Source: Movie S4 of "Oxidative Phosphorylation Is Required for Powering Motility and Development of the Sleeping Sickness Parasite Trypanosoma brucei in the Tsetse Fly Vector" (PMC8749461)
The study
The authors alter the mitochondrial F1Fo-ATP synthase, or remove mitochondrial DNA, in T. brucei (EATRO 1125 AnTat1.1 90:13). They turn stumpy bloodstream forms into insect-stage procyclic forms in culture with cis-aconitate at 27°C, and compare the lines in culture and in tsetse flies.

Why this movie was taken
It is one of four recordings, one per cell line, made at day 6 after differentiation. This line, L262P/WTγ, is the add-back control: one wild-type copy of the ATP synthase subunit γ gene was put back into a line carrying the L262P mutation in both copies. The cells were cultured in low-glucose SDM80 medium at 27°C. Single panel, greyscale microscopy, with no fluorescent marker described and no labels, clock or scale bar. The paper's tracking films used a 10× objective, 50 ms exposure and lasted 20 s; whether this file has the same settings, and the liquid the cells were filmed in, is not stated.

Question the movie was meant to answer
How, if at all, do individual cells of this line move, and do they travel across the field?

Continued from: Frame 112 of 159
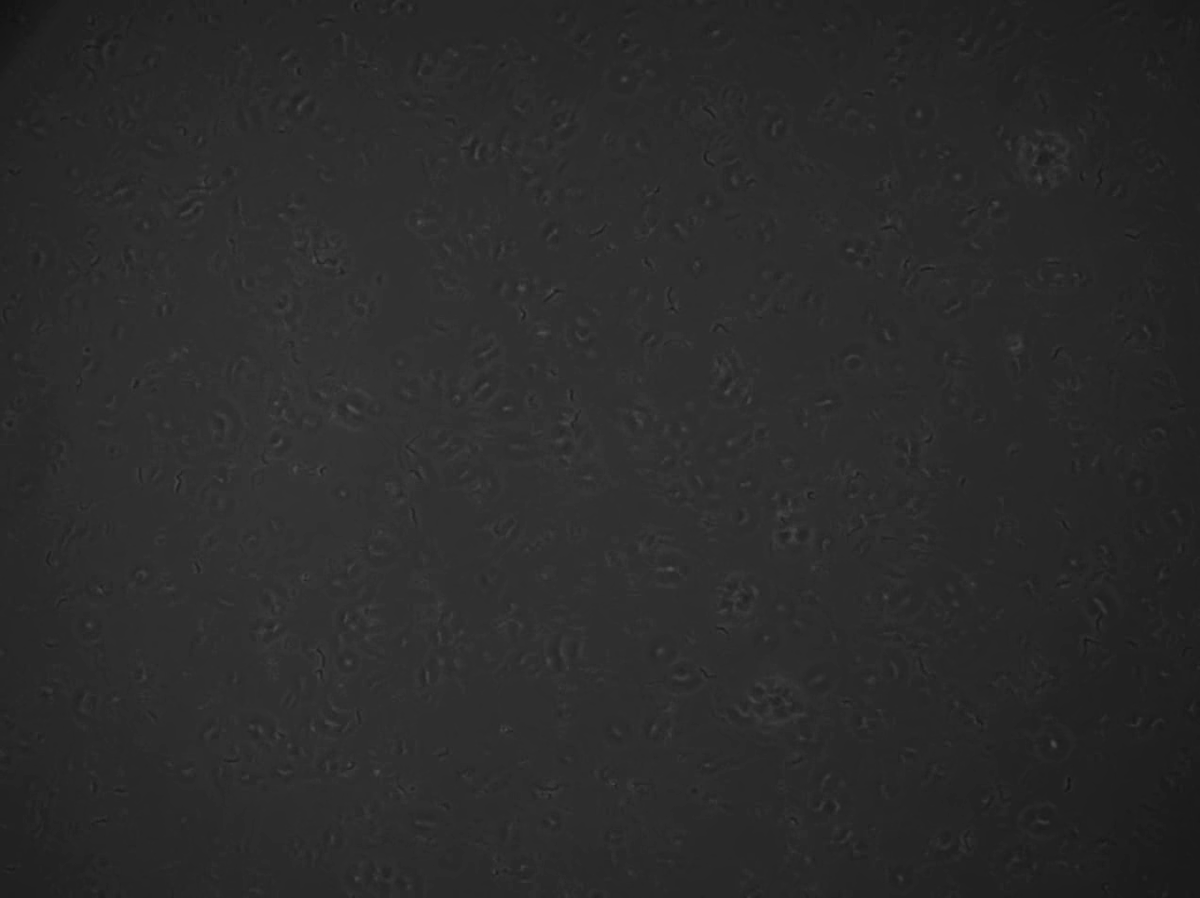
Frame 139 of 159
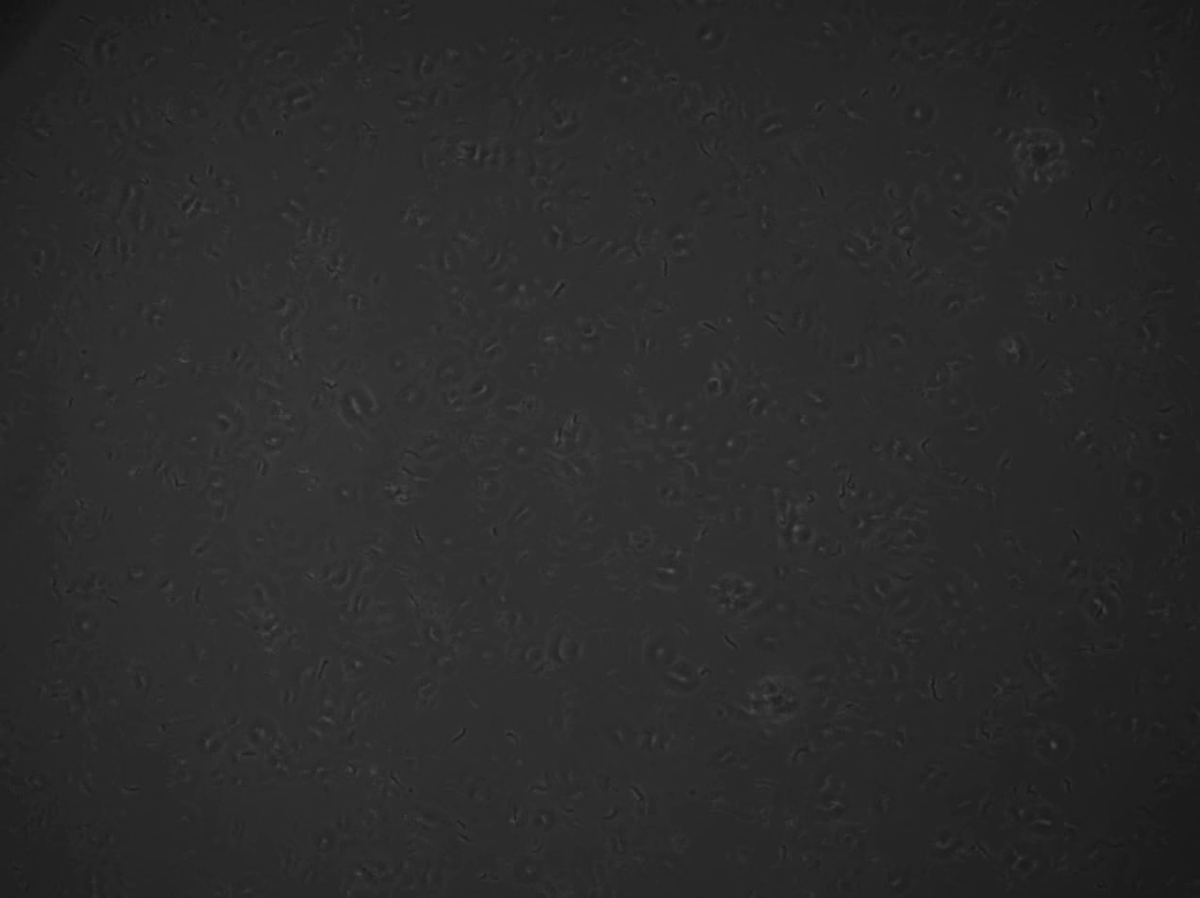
The cells are still dividing their effort between swimming and beating in place, late in the recording. Near the centre, the slanted cell seen in the last note is at almost the same site: over the latest steps it passes from a curved form through a hook to a straight rod without moving off. Meanwhile the slender rod below the central group advances another body length, the long wavy cell about one and a third, and the cell that left the rosette about two-thirds, each on the heading it had before. A large blurred cell above the rod has turned more upright, probably by rotating slightly above or below the focal plane.

The V-shaped outline has separated into two short rods, which fits two cells that were touching or overlapping. About two-fifths of tracked single cells again move more than half a body length. Headings differ from cell to cell and the lower large clump stays put, so a shared flow remains unlikely. Dynein still appears powered in runners and lingerers alike. For the lingerers, the limit is therefore more likely wave coordination or surface contact than ATP exhaustion, though ATP is unmeasured.

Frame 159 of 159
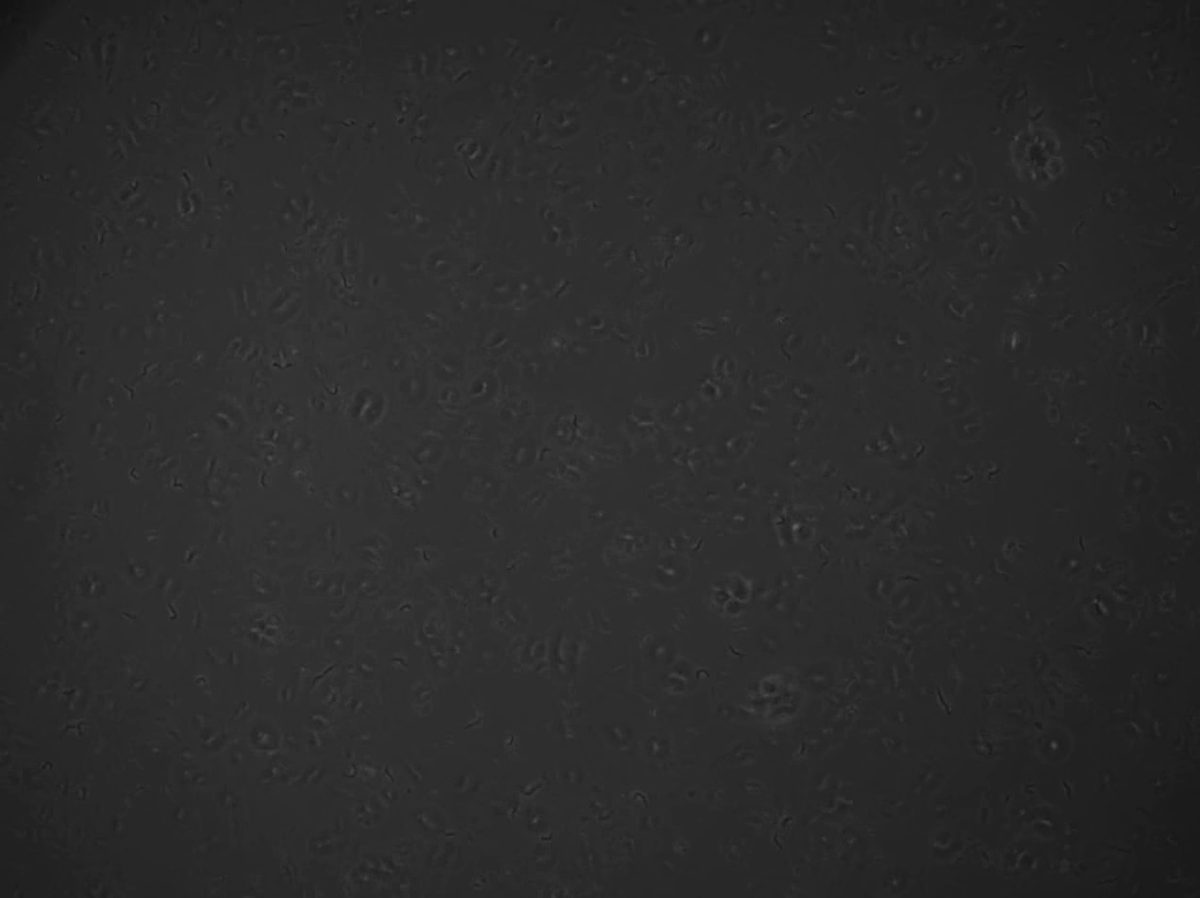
The cells end the recording still beating and swimming, with no sign that dynein is running short of ATP. The slanted cell near the centre is again a straight rod at almost the same site, after passing through bent shapes. To its left, a kinked cell has folded into a hook beside a large out-of-focus cell that has itself turned in place. The slender rod below the central group has swum on by about a body length, while the long wavy cell has slowed and shifts less than half a body length. One short, comma-like cell keeps the same shape and place over this interval and is probably inactive.

Across the recording, more than half of the single cells followed for at least half of it end more than a body length from where they were first seen, mostly along nearly straight lines pointing in all directions. The longest run is about six body lengths, roughly a tenth of the field, so cells travel but none crosses the whole field. This add-back line is therefore motile, by sustained propulsion in many cells and local beating in others. Whether the wild-type γ copy improves swimming needs the other lines under matched conditions.

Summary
Trypanosomes of the add-back line swim by bending a single attached flagellum, whose dynein motors burn ATP. In low glucose, procyclic cells normally get much of that ATP from proline-fuelled respiration and F1Fo-ATP synthase, whose coupling the wild-type γ copy should partly restore. Within single steps of frames 1–4 (about 0.4 s if the file lasts 20 s), separate cells folded, straightened and turned while their neighbours did not, so each was probably driven by its own axoneme. By frame 31 many had clearly travelled. In each later span of 27 frames about two-fifths of the in-focus single cells moved more than half a body length, often on a constant heading, while about a third barely left their sites. This mixture and the rate of shape change held to the end, with no loss of vigour. Swimmers headed in all directions and the lower large clump barely moved, so they propelled themselves. ATP was never measured.

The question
Yes: individual cells of this line both beat and travel. Of the single cells followed for at least half of the recording, more than half ended over a body length away, mostly along nearly straight lines. Typical swimmers advance about one body length in 40 frames; the longest run followed is about six body lengths. None crosses the whole field. If the file lasts 20 s and cells are about 20 µm long, typical net speed is near 4 µm/s. That is close to the net 4.6 µm/s of control cells in another study (PMC9536576) but below the 20–40 µm/s maximum of forward stretches in procyclic cells (PMC7987620). Timing and scale are not stated, and cells leaving focus are lost, so speeds and fractions are approximate. The companion recordings, including the homozygous L262P line, also show straight runs, with per-frame displacements at least as large. Density and focus differ, so these films give no evidence that the wild-type γ copy improved swimming.

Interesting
1. Runners and lingerers coexist, and both bend vigorously. A long wavy cell and a slender rod below the central group swim for many beats on one heading, while a slanted cell near the centre refolds at one site from at least frame 85 to the end. Sustained tip-to-base waves against frequent reversals, surface contact or late division could explain the split; ATP shortage seems less likely. The split is certain, its cause is not. High-speed imaging of wave direction at higher magnification, in deeper chambers and with ATP sensors, would separate these.

2. A clump assembles. A loose group just above the lower large clump becomes a compact rosette by frame 85 and stays compact to frame 159, while a single cell swims away from its edge. Members may adhere while their flagella pull against each other, or may be failing to separate after division; refocusing could contribute. Confidence is moderate for the change, low for the cause. Nuclear and kinetoplast staining with continuous imaging would test this.

3. The bright body below the upper clump and the clump itself both creep by roughly a body length or less in a similar direction, but not together: the body moves mostly before frame 85, the clump mostly after frame 58. That timing weakens a single shared current and leaves pushing by beating cells possible. The creep is fairly certain, its cause is not. Inert beads, with and without immobilised cells, would distinguish them.

